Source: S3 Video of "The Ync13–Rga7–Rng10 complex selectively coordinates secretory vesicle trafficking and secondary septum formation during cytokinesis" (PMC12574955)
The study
The authors use genetics, live-cell microscopy and binding assays in the fission yeast Schizosaccharomyces pombe to study how secretory vesicles are brought to the division site during cytokinesis, and what the Munc13-family protein Ync13, the F-BAR protein Rga7 and the coiled-coil protein Rng10 do in it.

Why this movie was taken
It is one of three matching movies (wild type, rng10 deletion, ync13 deletion). This is the ync13 deletion (label "ync13D"). Grey/white signal is Trs120-3GFP, a subunit of the TRAPP-II vesicle-tethering complex, used to mark vesicles. Coloured dots and lines are manual tracks of individual puncta, not fluorescence. Single panel, middle focal plane, cells grown in minimal medium at 25°C and filmed continuously during contractile-ring constriction. The ring marker (Rlc1-tdTomato) was recorded separately; no ring position is labelled in the two frames seen. The clock is min:s, 00:00 to 02:12; the file has 600 frames. No scale bar is seen.

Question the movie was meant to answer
How do Trs120-marked puncta move, where do they end up, and how long do they stay visible in a dividing cell lacking Ync13?

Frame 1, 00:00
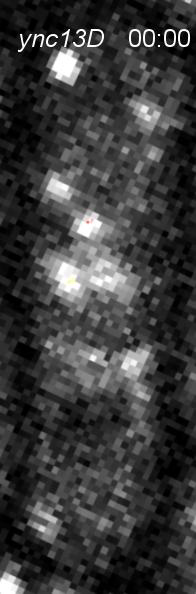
A fission yeast cell divides by constricting an actomyosin ring while building a septum behind it, so secretory vesicles must bring new membrane and wall-synthesising enzymes to the cleavage furrow. Vesicles leave the trans-Golgi, travel by myosin V on actin cables or by diffusion, are captured by tethers such as TRAPP-II and the exocyst, and fuse through SNAREs. Trs120 belongs to TRAPP-II, so its puncta should mark vesicles, though TRAPP-II also sits on late Golgi, and some larger, brighter spots may be that. Munc13 proteins elsewhere prime SNARE fusion and can help tether vesicles. Removing Ync13 therefore tests whether arriving vesicles are still captured and how long they keep Trs120 before fusing, losing the tether or leaving.

At the start, this cell still makes Trs120-bearing compartments and holds many of them in its middle region: a bright punctum near one side lies beside a broader patch, with a second, dimmer group a little further along the cell. Others lie toward both ends. That clustering suggests delivery to the division site is not abolished, but the ring is not shown, so the exact plane is a guess. Tracking has begun on a punctum in the cluster and one just outside it; a single frame cannot show whether either is moving or docked.

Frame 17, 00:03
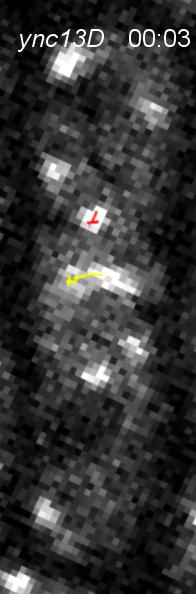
Two behaviours separate within three seconds. The tracked Trs120 punctum just outside the central cluster only jitters about one spot and stays bright, so it is confined: perhaps a vesicle held on a tether or actin, or a late-Golgi compartment, which is larger and drifts slowly. The one inside the cluster jiggles for about a second, then edges inward and, in the last second, is tracked across roughly a quarter of the cell's width into the neighbouring patch. A compartment that can still shift like this is probably not yet stably docked. A directed run on actin, diffusion, or a track switched to a neighbour in this crowd would all look alike.

The surrounding cluster keeps rearranging, ending as a band across the cell, which fits vesicles exchanging near a division plane, though out-of-focus movement contributes. The dimmer group now resolves into two compact puncta. Neither tracked punctum has lost Trs120, so fusion or tether release cannot yet be judged.

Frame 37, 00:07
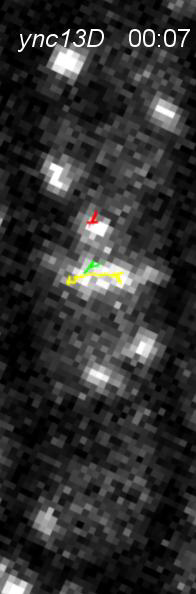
The mobile Trs120 compartment now changes behaviour: it finishes its run across the central band within about a second, then stays near the band's far side for roughly three seconds, only jittering. That move-then-confine pattern is what capture at the division site would look like, so initial tethering probably can occur without Ync13. Crowding could equally trap it, or hide a switch between neighbouring puncta, and confinement does not prove docking. Because it travelled along the band, across the cell, it was probably moving within the division plane, on actin there or by diffusion.

A second compartment becomes trackable at the band's edge near 00:07 and shifts into it in under a second, suggesting the area still gains vesicles. The punctum just outside keeps Trs120, though its track no longer grows and the signal now sits slightly nearer the band: slow drift, or a replacement. The band itself persists, and more distant puncta barely move, as late Golgi might. No tracked punctum clearly loses Trs120, so fusion remains untested.

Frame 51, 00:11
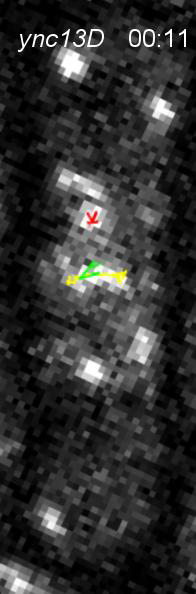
Trs120 compartments reaching the central band now stay there rather than passing through. The newcomer at its edge moves a little deeper into the band by about 00:09, then its track barely grows. The compartment that crossed earlier adds only short jitter steps. Both look confined, as expected if TRAPP-II-marked vesicles can still be captured without Ync13, although crowding could hide exchanges between neighbours. The band flickers in shape and brightness but persists, with no clear Trs120 loss from which to time fusion.

The punctum just outside the band is tracked again with a small step back near its starting place, so the earlier shift toward the band was not sustained drift. It dims around 00:09 to 00:10 and is bright again by 00:11, so that dip was probably focus or noise, not fusion. Farther out, one compartment intermittently stretches toward it, perhaps a late-Golgi element changing shape or two overlapping puncta.

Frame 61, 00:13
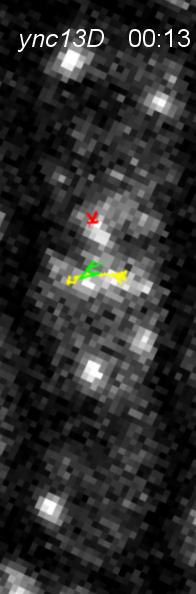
The Trs120 compartments outside the band prove the more mobile ones this time. The elongated element beyond the tracked punctum crosses roughly a third of the cell's width in about a second, nearly touching that punctum on the way. It then broadens into a faint patch on the other side by 00:13. My earlier reading of it as stretching toward the punctum now looks less likely than a moving compartment, perhaps a tubular late-Golgi element or a vesicle cluster. Its fading could be dispersal, Trs120 release or loss of focus; away from the band, fusion at the septum is an unlikely cause.

From about 00:12, the signal at the tracked punctum lies a short step closer to the band, although its track has stopped growing. It may have loosened from its confinement, or a neighbour may have replaced it. It does not reach the band, whose tracks also stay unchanged while its Trs120 signal persists, consistent with retention but not proof of docking.

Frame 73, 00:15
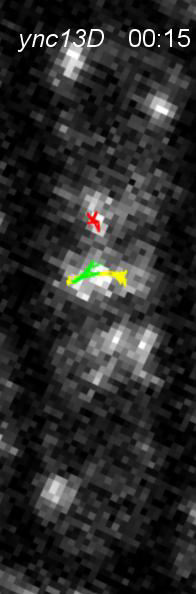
The most striking change is in one of the two compact Trs120 compartments on the far side of the band from the tracked punctum. Within about a second it dims and stretches into a short file pointing toward its neighbour and the band. The file then breaks into separate spots, and by 00:15 most of the signal lies beside that neighbour, with little left at the original site. This could be a late-Golgi element being remodelled or releasing vesicles, a clustered group dispersing, or overlapping compartments moving apart. None of the signal visibly reaches the band, so delivery is not shown.

Inside the band, the newcomer takes a short step along it near 00:14, then only jitters. My earlier reading of it as settled was therefore too firm: it may be loosely held before stable tethering. The track of the punctum outside now includes its short step toward the band, supporting slight loosening over replacement, though its signal becomes more diffuse. The band keeps its Trs120, so fusion remains untimed.

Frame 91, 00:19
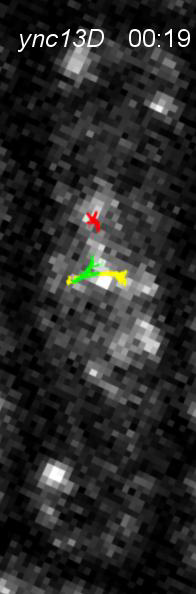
Trs120-marked compartments now occupy the gap between the outside punctum and the band. Around 00:16 to 00:17 signal extends from that punctum toward the band as a short file, and by 00:18 a spot sits at the band's near edge while signal persists at the punctum. That could be a vesicle leaving a late-Golgi element for the division site, but separate compartments passing through focus would look alike. The punctum's track does not follow, and its signal lies slightly farther from the band by 00:19, which weakens my earlier suggestion that it was loosening toward it.

The newcomer's track grows by 00:19 toward this same edge, so that compartment is still mobile, or the track has switched to the spot. The band dims from about 00:17, then shows a compact bright spot at 00:19. Vesicles may be losing Trs120 and being replaced, but focus could explain both. On the band's far side, the compartments repeatedly merge and separate without clearly entering it.

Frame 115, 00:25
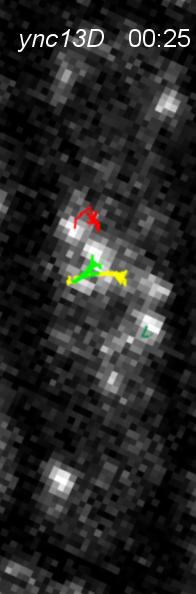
The division region keeps exchanging Trs120 compartments with its surroundings rather than filling and settling. The compact spot seen in the band at 00:19 is gone within a second, then signal rebuilds there and stays stronger from 00:22. That brief loss could be tether release or fusion, but focus or replacement is just as likely. The newcomer adds only a small step near 00:24, consistent with loose confinement. The track that crossed the band no longer grows, so its compartment may be still, lost or no longer followed.

Around 00:22 an arc of signal joins the band's far end to the compartments beyond it, the first hint of contact there. It could be vesicles passing between them or several overlapping in focus; direction is unclear. One of those compartments is now tracked and makes only short steps. The outside punctum shifts sideways toward the cell side from about 00:23, so it is less firmly held than I first thought, while signal persists between it and the band.

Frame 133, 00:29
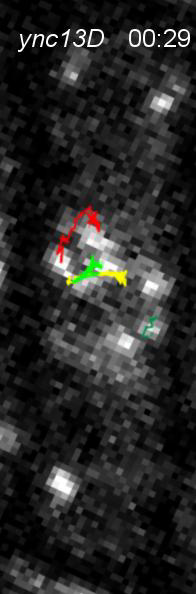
The punctum that began outside the band now reaches it, giving the clearest arrival so far without Ync13. After its sideways shift, this Trs120 compartment travels along the cell side in short, uneven steps, covering about a quarter of the cell's width in roughly two seconds. From about 00:27 it hardly advances and remains bright at the band's end. My doubt at 00:19 that it was loosening toward the band was therefore too strong: it took a roundabout route. After long confinement, release followed by a run on cortical actin or by diffusion is plausible, as is a switch to a neighbour. The pause resembles capture, but is too short to show stable tethering.

Beyond the band's other end, the tracked compartment makes short steps toward the band and dims after about 00:27 without disappearing. Nearby signal spreads and regroups, so remodelling, partial Trs120 release or focus could explain this. The band's older tracks do not grow although its signal persists, leaving fusion untimed.

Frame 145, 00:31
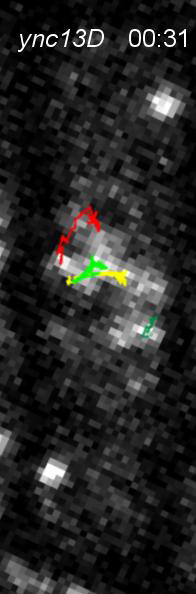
The newly arrived Trs120 compartment now stays where it stopped. At the band's end beside the cell side, it remains bright for about two more seconds while its track gains almost nothing, bringing the pause to roughly four seconds. This strengthens the case for capture without Ync13, although Trs120 retention alone cannot separate a tethered vesicle that has not fused from one trapped by crowding.

At the band's opposite end, a Trs120 spot repeatedly stretches along the band and becomes compact again, then is diffuse by 00:31. This fits loosely held vesicles shifting within the division plane, or neighbours passing through focus. Near 00:31 a short file also joins the band to where the arrived punctum began, then fades, so that approach may still carry traffic.

Beyond the band, the tracked compartment only jitters and brightens again, so its earlier dimming was probably focus or remodelling rather than lasting Trs120 release. The group beside it disperses, then regains signal closer to it. No fusion can be timed.

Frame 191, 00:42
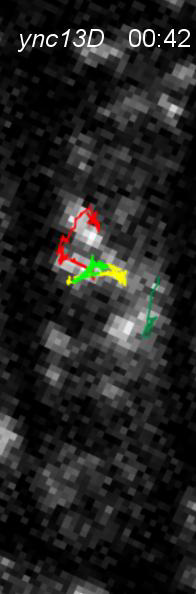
The Trs120 compartment paused at the band's end is released again, so my 00:31 case for capture there was too strong. It makes only small jitters beside the cell side until about 00:40, a pause of roughly 12 seconds. Its track then runs inward along the band within about a second, and by 00:42 it jitters near the middle. A weak tether could have let go, followed by movement along the division plane on actin or by diffusion. The band is crowded and some signal stays at its end, so a switch to a neighbour remains possible.

A compartment beyond the other end also approaches: its signal starts moving around 00:38, and its track extends to the band's edge by 00:42. This is the clearest inward run from that side, though most of the bright group stays behind.

From about 00:38 Trs120 strengthens at the first compartment's starting area, and around 00:40 a file of signal again joins it to the band. Distant puncta toward both cell ends fade over the same seconds. They probably drift out of focus, but a general loss of focus would not brighten the starting area, so new compartments probably gather there. The band itself dims only a little, so fusion remains untimed.

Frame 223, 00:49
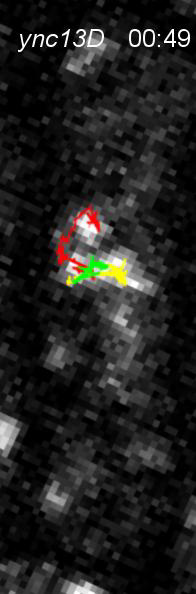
The compartment that came in from the far side ends its track inside the band, not at its edge. After reaching the edge at about 00:42 it takes a short sideways step and pauses for about four seconds. At 00:46 it then makes one quick run inward along the band, about a quarter of the cell's width, into the bright spot beside the compartment that crossed earlier, and its track stops there. That end of the band brightens sharply at the same moment while the edge it left dims, which fits Trs120 being carried deeper into the division plane rather than lost. A brief stop at the edge followed by movement to a firmer site is plausible, as is a track switch to the bright neighbour. With its Trs120 now mixed into that crowd, the ending times neither fusion nor tether release.

The bright group it left disperses into a haze by 00:48, then a compact spot lies closer to the band at 00:49, perhaps late-Golgi remodelling or new vesicles.

Inside the band, the other compartments make only short steps, including the one released earlier, consistent with loose confinement. Its starting area stays bright, so other Trs120 compartments occupy it, or its track had switched.

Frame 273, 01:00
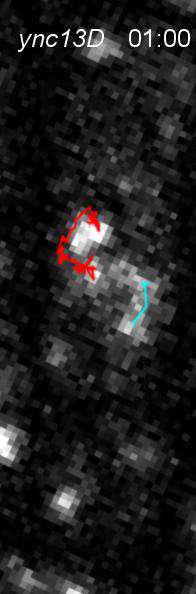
Two long-held Trs120 compartments now drop out of tracking in the band, giving the first long residence times without Ync13. The newcomer's track, followed since about 00:07, is last seen just before 00:55, after roughly 47 seconds. The compartment that crossed the band early makes a last run back along it around 00:58, and its track is last seen at 00:59, about a minute after tracking began. Wild-type Trs120 puncta have been reported to stay at the division site for only about 8 seconds (PMC4833314), so both stays look long, provided each track followed one compartment. Neither ending comes with a clear, lasting fall in Trs120 around the last position, so loss among neighbours is as likely as Trs120 release or fusion.

Supply continues. The group beyond the band compacts by 00:56; by 00:58 a newly tracked compartment has run from it to the band's edge in about half a second, leaving signal behind, and it then hardly moves. So fast a run is easier to explain by actin-based transport than by slow drift, and the stop resembles delivery followed by early capture. The compartment released earlier only jitters mid-band, while its bright starting area grows, probably late Golgi or more clustered vesicles.

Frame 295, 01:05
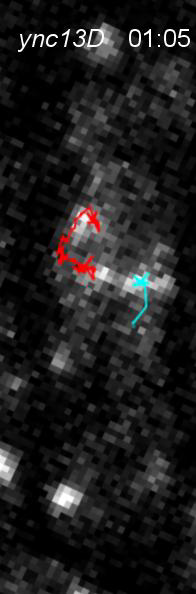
The latest arrival now looks captured: after running in by 00:58, this Trs120 compartment stays at the band's far side for about seven seconds, its track filling in with short back-and-forth steps around one spot. That outlasts the roughly four-second pause the earlier arrival made at this edge before running deeper into the band, and is what a vesicle on a short, flexible tether would do, so early capture still seems possible without Ync13. Its signal weakens around 01:03 but is bright again by 01:05, so that dip was not lasting Trs120 release. The rebound could include a newly arrived neighbour, since the group it came from fades meanwhile.

The compartment released earlier appears stalled: its track hardly grows, while nearby Trs120 lies slightly further along the band. The bright cluster at its starting area dims after about 01:03, with haze spreading away from the band by 01:05. A distant punctum stays bright, so late-Golgi remodelling or cluster dispersal is plausible, though local focus could contribute. Neither remaining track ends, so no new lifetime is obtained.

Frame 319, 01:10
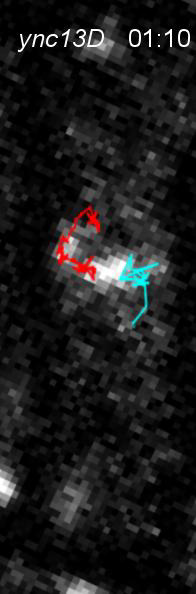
The Trs120 compartment that looked captured at 01:05 breaks its confinement, so my reading of early capture was too firm. From 01:06 it steps inward along the band, jumps off the band toward the outside punctum's cell half, and is back near its stopping place by 01:07. It then swings toward the cell side by 01:08 and returns inward by 01:10, next to the compartment stalled mid-band. Repeated reversals fit a vesicle on a loose or failing tether, or local diffusion, better than one steady myosin run. Some jumps could be track switches between neighbours.

The mid-band signal brightens as the two converge, suggesting clustering or new arrivals, not loss by fusion.

The cluster at the outside punctum's starting area dwindles, while by 01:09 to 01:10 Trs120 appears along the cell side, where the earlier compartment approached the band. A shared route, perhaps on cortical actin, is plausible, although this signal is untracked. No track ends, so no lifetime is added.

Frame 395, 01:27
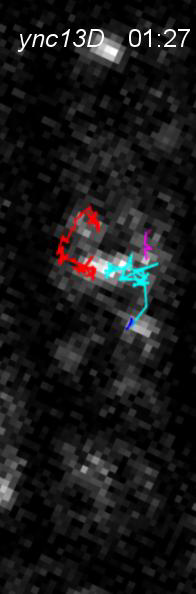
Both remaining long-tracked Trs120 compartments are now held together mid-band. The one that had been swinging about takes a last run inward along the band by 01:15, then only jitters beside the stalled one for about ten seconds. This makes my 01:10 "failing tether" less likely: it may have been loosely held while finding a firmer site, though crowding could also confine it or hide switches. The stalled compartment has now been tracked at the band for roughly a minute and has not visibly lost Trs120. Such persistence would suit vesicles that are tethered but slow to fuse, but replacement by neighbours and the wild-type comparison limit that reading.

Supply continues from both sides. The group beyond the band rebuilds, and a compartment tracked there from 01:18 barely moves. Between 01:24 and 01:27 another is tracked in short steps near the band's opposite face; signal at the track's bandward end suggests approach. The older starting area brightens by 01:18, then fades, so its earlier dwindling was temporary.

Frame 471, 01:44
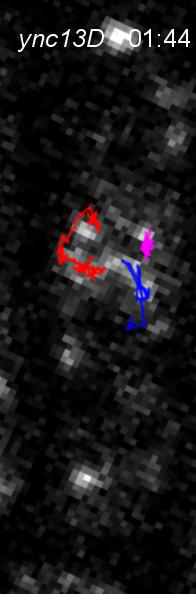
A third long-held Trs120 compartment now drops out of tracking. The one that ran in by 00:58 and came to rest mid-band is last tracked just after 01:30, a stay of about 33 seconds. Trs120 in the middle of the band flickers but is not clearly lower over the next seconds, whereas the punctum on the opposite face briefly dims at about 01:31. This ending therefore does not report local Trs120 release: mixing with its neighbour, or a small change of focus, would look the same, and fusion stays unproven. The stalled neighbour gains almost no track, remaining at the band for over 75 seconds, and Trs120 beside it persists through 01:38.

A new compartment from beyond the band follows nearly the same route: it runs to the edge by 01:30, then between 01:32 and 01:38 shuttles in and out of the band, with little net movement afterward. That fits reversible capture or local diffusion before firmer tethering. The opposite-face punctum only jitters for these 17 seconds, so my suggestion that it was approaching looks wrong; it is confined nearby.

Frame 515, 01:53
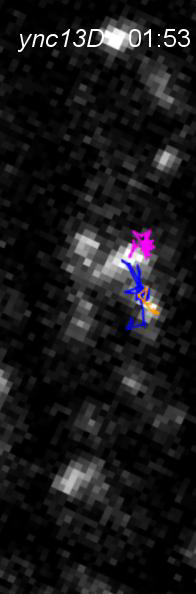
The longest-followed Trs120 compartment now drops out of tracking: the stalled one takes short steps further inward by 01:48, is still tracked at 01:52 and is gone by 01:53, roughly 85 seconds after reaching the band. Unlike the earlier losses, the mid-band signal beside it is then near its strongest, so tether release or fusion is less clear. Mixing into this crowd could have ended the track just as well, making this a lower limit on its stay.

The crowd grows as the opposite-face punctum leaves its confinement, stepping sideways by 01:47 and then inward to the bright patch by 01:52. It therefore did approach, so my 01:44 dismissal was premature. Such convergence fits vesicles accumulating while still tethered, which slow fusion without Ync13 could produce, though faster supply would look similar.

A further compartment, tracked from about 01:50, runs to the band's other edge by 01:53 and partly reverses, while the earlier arrival there barely moves. Delivery from both sides thus continues.

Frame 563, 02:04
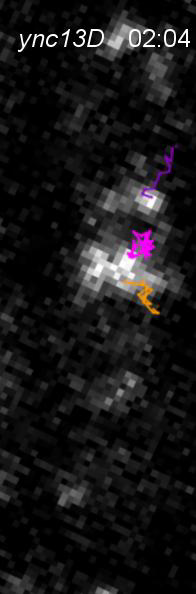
The division site now gains Trs120 faster than it loses it: the band brightens by about a fifth between 01:53 and 02:04, although the surrounding cytoplasm does not. More arrivals, longer retention, or both would do this. One compartment still drops out: the one that reached the edge by 01:30 and then shuttled is no longer tracked at 01:55, a stay of roughly 24 seconds. Bright neighbours overlap its last position, so fusion, Trs120 release and mixing into the crowd cannot be separated.

The compartment first tracked around 01:50 pauses near the same edge until about 01:59, then steps inward and along the band through 02:04. Its partial reversal at 01:53 was therefore not a departure. The opposite-face compartment adds only short steps beside the bright patch, suggesting confinement.

From that face, a punctum held farther out until about 02:00 makes a fast inward run by 02:02, then slows short of the band. Release onto actin is plausible, though diffusion would also fit. A distant punctum dims while the band brightens, so Trs120 now concentrates at the probable division site; focus may contribute.

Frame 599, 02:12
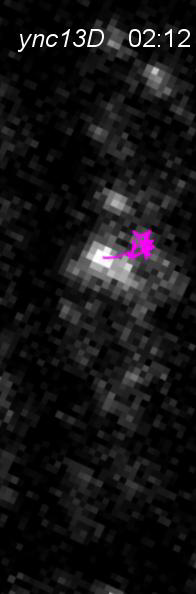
The division site is still taking in Trs120 compartments as the movie ends. The opposite-face compartment, which I called confined at 02:04, makes a quick run into the brightest part of the band by 02:06, then barely moves. It is still tracked at 02:12, about 20 seconds after first reaching the patch, so its stay is only a lower limit.

The punctum that had slowed short of the band resumes inward by 02:07, reaches the band's face at 02:08 and runs on into the bright band, where its track stops by 02:09. Trs120 at that place is as strong just afterwards as before, so this compartment most likely joined the crowd; its end is no sign of rapid fusion. The compartment at the other edge also steps further in by 02:08 and is last tracked at 02:11, roughly 18 seconds after arriving. That part of the band dims over the last few seconds, so Trs120 release, fusion or focus could be ending this stay.

Across the movie, delivery and at least loose capture persist without Ync13, with stays up to over a minute, against about 8 seconds reported for wild-type Trs120 puncta (PMC4833314). That fits tethering followed by slow or inefficient fusion, but fusion itself is not reported here.

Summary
In dividing fission yeast, secretory vesicles reach the cleavage furrow on actin or by diffusion, are tethered, and fuse to supply membrane and wall enzymes. Without Ync13, Trs120-marked compartments still gather in a band across the mid-cell, probably the division plane. One crosses the band by 00:07 and another enters then. A punctum confined outside travels along the cell side to the band by about 00:27, pauses for about 12 seconds, then moves inward. Further compartments arrive around 00:42, 00:58, 01:30, 01:53 and 02:08. Many stop, then shift along the band or briefly leave it, which fits loose capture before firmer holding. Tracks end at intervals, but most end among bright neighbours with no clear local loss of Trs120. Band signal sags between about 01:14 and 01:48, then climbs close to its starting level by 02:05, although the cytoplasm keeps fading. Continued supply together with variable, sometimes long retention would explain this. Slow fusion is a plausible cause, but fusion itself is never seen.

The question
Mostly answered for movement and destination, partly for duration. Trs120 puncta alternate between confined jitter and short runs, with frequent reversals (00:42 and 01:10 show such paths). Most tracked ones end up in the mid-cell band, approaching from both sides. Tracked stays there last roughly 18, 24, 33, 47, 60 (ending at 00:59) and 85 seconds (ending at 01:53). Two others (00:46, 02:09) ran into the bright band and were lost in it within seconds, so they give no lifetime. One is still tracked at 02:12, and early ones were already at the band, so several values are lower limits. Wild-type Trs120 puncta stay about 8 seconds (PMC4833314), and tracks in the matching wild-type movie grow for no more than about five seconds each, mostly as direct approaches. The stays without Ync13 therefore look long. Crowding, track switches, focus, one cell and no marked ring limit the comparison; wild-type lines also stay drawn after growth stops, so they do not time Trs120 loss.

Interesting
First, compartments wander within the band before settling (01:06 to 01:15, 01:32 to 01:38). In wild type, vesicles marked by the SNARE Syb1 showed no obvious sideways movement along the division plane (PMC4833314), so attachment here may be reversible and weak. I am moderately confident of the movement, less so of the cause; imaging with an exocyst subunit, with and without exocyst mutations, could test it.

Second, one compartment takes a detour along the cell side (00:23 to 00:29), and untracked Trs120 later appears there (01:09 to 01:10). Cortical actin could provide a shared route. My confidence is low, with one tracked example. Imaging actin cables together with Trs120 would test it better than deleting formin For3, which already removes most Trs120 from the division site (PMC4833314).

Third, clusters beside the band disperse and rebuild, and tracked runs start from the one beyond it (by 00:58). Late Golgi near the division site may supply vesicles locally; Trs120 partly overlaps the late-Golgi marker Sec72 (PMC4833314). I am fairly sure of the regrouping, unsure of its identity, since overlapping vesicles look similar; co-imaging Sec72 here in three dimensions would help.

